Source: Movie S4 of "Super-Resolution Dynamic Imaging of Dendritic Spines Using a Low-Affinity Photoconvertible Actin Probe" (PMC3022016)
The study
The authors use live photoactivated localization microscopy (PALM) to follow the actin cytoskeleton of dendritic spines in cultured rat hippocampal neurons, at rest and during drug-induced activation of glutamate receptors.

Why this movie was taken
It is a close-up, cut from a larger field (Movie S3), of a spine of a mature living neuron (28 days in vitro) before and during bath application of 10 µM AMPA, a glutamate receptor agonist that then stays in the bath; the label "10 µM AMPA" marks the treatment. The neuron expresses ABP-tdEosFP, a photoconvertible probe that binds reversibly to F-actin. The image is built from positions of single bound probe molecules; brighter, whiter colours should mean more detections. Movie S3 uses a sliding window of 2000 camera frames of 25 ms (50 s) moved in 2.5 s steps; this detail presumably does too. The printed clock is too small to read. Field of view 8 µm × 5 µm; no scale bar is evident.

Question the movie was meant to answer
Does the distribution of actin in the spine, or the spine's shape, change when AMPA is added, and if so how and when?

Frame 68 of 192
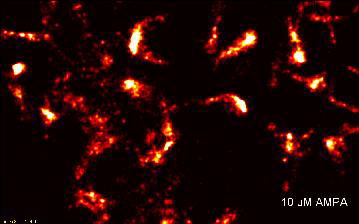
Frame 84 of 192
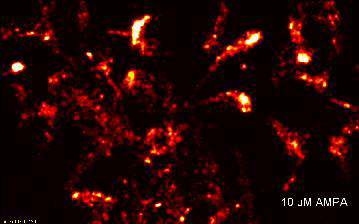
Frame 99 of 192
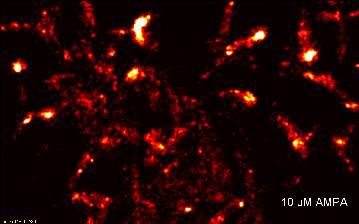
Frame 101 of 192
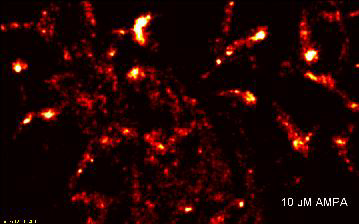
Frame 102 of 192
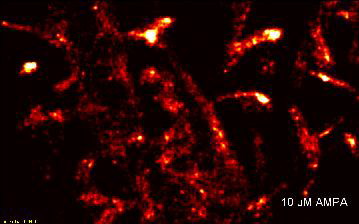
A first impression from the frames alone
F-actin moves from spine foci to a longitudinally organised dendrite: two edge strands and a central strand with actin-poor lanes between them. Seen: this region is nearly empty of probe at the start. It fills with scattered puncta from about frame 66-84, then a mesh. From frame 102 it resolves into a right-edge band, a strand on the opposite side and a thick central strand, roughly parallel, with darker lanes between them that last to about frame 181. The outer strands lie about 1.5-2 µm apart by eye, plausible for a thick dendrite. Established: strong glutamate receptor activation can remove spine F-actin and build dendritic filaments. Inference: the outer strands may be the cortical shell seen edge-on. The central strand and dark lanes may reflect a longitudinal bundle beside excluded volumes such as mitochondria or microtubule bundles. The lanes and central strand go beyond a simple transfer from spines to shaft.

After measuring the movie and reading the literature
Parallel actin strands appear along dendrites after AMPA
In one neuron given a glutamate-receptor drug, actin label fills the space between fading spines within about four minutes and shows parallel strands with dark lanes, but a similar edge-and-centre pattern is printed for an untreated dendrite in the same paper, so the drug may have revealed rather than built it.

What cannot be tested comes first. There is no vehicle-treated copy of this field, no focus series and no membrane or organelle marker, so neither the cause of the strands nor the nature of the lanes is settled. And one check came out against the interesting reading: Figure 2B,C of the source paper shows an untreated dendrite with two bright edges, a central peak and low signal between.

What is seen is sound, for 1 area in 1 neuron. Spine foci tighten and then dim after AMPA, and the ground between them fills. A right and a central strand run 0.60-0.71 µm apart across a nearly empty lane, with a left strand about 1 µm further. They recur in at least 4 reconstructions that share no camera frames, so noise and window memory are excluded.

The timing is less dramatic than it looks. At frame 102 the counter skips the overlapping windows, so a normal 50 s change appears in one step, though with a larger lateral shift. A right-hand arc is visible before it. The last frame is a copy of frame 102. The late loss of strands goes with a field-wide change in quality.

Movie S3 is the parent recording, not a repeat. There, line signal after frame 102 is above the preceding post-AMPA frames clearly in 5 of 7 regions, but above the pre-AMPA frames in only 4 of 7. In Movie S4 the detector ranges before and after overlap. Untreated Movie S1 and Figure 4A show no such strands by eye, in other recordings. Whole-field refocus is unlikely, but local lifting or swelling of the left dendrites is not excluded; my test of it failed.

The best reading, about 50%, is that shafts gain bound actin as spines lose it, and that mostly ordinary dendritic edges and inner filaments become visible, with some added longitudinal actin. Shaft movement into the optical slice is the main rival, about 35%. Transfer of material from spines is not shown, since activation power was tuned. Lanes may lie inside one dendrite or between neighbours.

The source reports the spine-to-shaft change with numbers and prints the strands and lane in Figure 6A at 450 s without describing them in the text read. Calabrese 2022 (PMC9558009) already describes linear shaft filaments within five minutes of NMDA. Little is left as new: a live AMPA example in one neuron.

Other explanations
(1) The shaft swells, lifts or tilts into the ~500 nm optical slice, so that a pre-existing edge-and-centre pattern comes into view (about 35% as main cause). For: Fig. 2B,C shows that pattern untreated; at the splice the left of S3 shifts 4-6 px and the right about 2 px; swelling accompanies this type of response. Against: focus was stabilised and the right field's high-frequency fraction rises smoothly from 0.258 to 0.318 over frames 61-181 with no step at 102, which tests a whole-field change but not a local lift. An attempt to test local focus on three spines lost the objects and is not usable. 
(2) For the lanes only, separate neurites with gaps between them (about 45%). For: troughs near background; S3 left has several overlapping processes; two spines seem by eye to attach to different strands. Against: constant spacing, which neighbours could also keep. 
(3) For the lanes only, space inside one dendrite: hollow between cortical edges, or excluded by mitochondria or microtubules (about 50%). For: Fig. 2C has similar low-signal gaps within a shaft. No marker separates these. 
(4) Time or light exposure without AMPA (about 10%). S1 argues against, in 1 other cell. 
(5) Rendering or edit artefact for the strands themselves (under 5%): 4 independent windows, S3 and Fig. 6A agree. The edit does exaggerate the suddenness at 102.

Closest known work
Nearest: PMC9558009 (opened), Calabrese 2022. NMDA on cultured rat hippocampal neurons: spine F-actin lost and long unbranched filaments formed in dendrite shafts in <5 min, with swelling; filaments rarely parallel to the shaft in controls. Same: direction, minutes timing, linear organisation. Differs: NMDA not AMPA; no live super-resolution; lanes not described in passages read. 
PMC7371643 (opened), Lavoie-Cardinal 2020: activity turns dendritic F-actin rings into longitudinal fibres, Ca2+ and NMDA-receptor dependent; fixed, 8-13 DIV, STED. 
PMC6669925 (opened): resting shaft actin patches with longitudinal and branched filaments, devoid of microtubules; no such stimulation in passages read. 
PMC3022016 itself, Fig. 2B,C: resting edge-and-centre pattern. 
PMC11326776 and PMC3899004: only abstract openings seen.
Left as new: only the live appearance of the separated strands and lanes after AMPA in 1 area of 1 neuron.

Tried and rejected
Results against or neutral to the reading: 
- S3 line detector, 1.31 µm, means for frames 1 and 21 / frames 41-101 / frames 102-182: UL 99/30/142; UM 366/232/329; S4 area 235/140/318; lower-left 239/179/335; lower-mid 262/210/352; mid-right 101/50/30; right 252/164/172. So after AMPA the signal first drops and later recovers; it exceeds the pre-AMPA level in 4 of 7 and falls below in 3 of 7. 
- S4 detector ranges before and after overlap; S1 per unit area (3.6 times the field) is about 290-1010 px at 1.4 µm, overlapping S4 before AMPA and falling with time. 
- Structure-tensor coherence rose in S4 (0.06-0.14 to 0.25-0.50 at 102-181), but an untreated S1 box reached 0.43, and other S3 boxes showed no consistent rise: not discriminating. 
- Rotation anisotropy was 1.7 at frame 1 too, from spine foci. 
- Spine half-max areas to test local focus: tracking lost. 
- First line detector runs failed. 
- Refocus at 101/102 considered; the counter explains the step as a skipped window, without excluding movement.

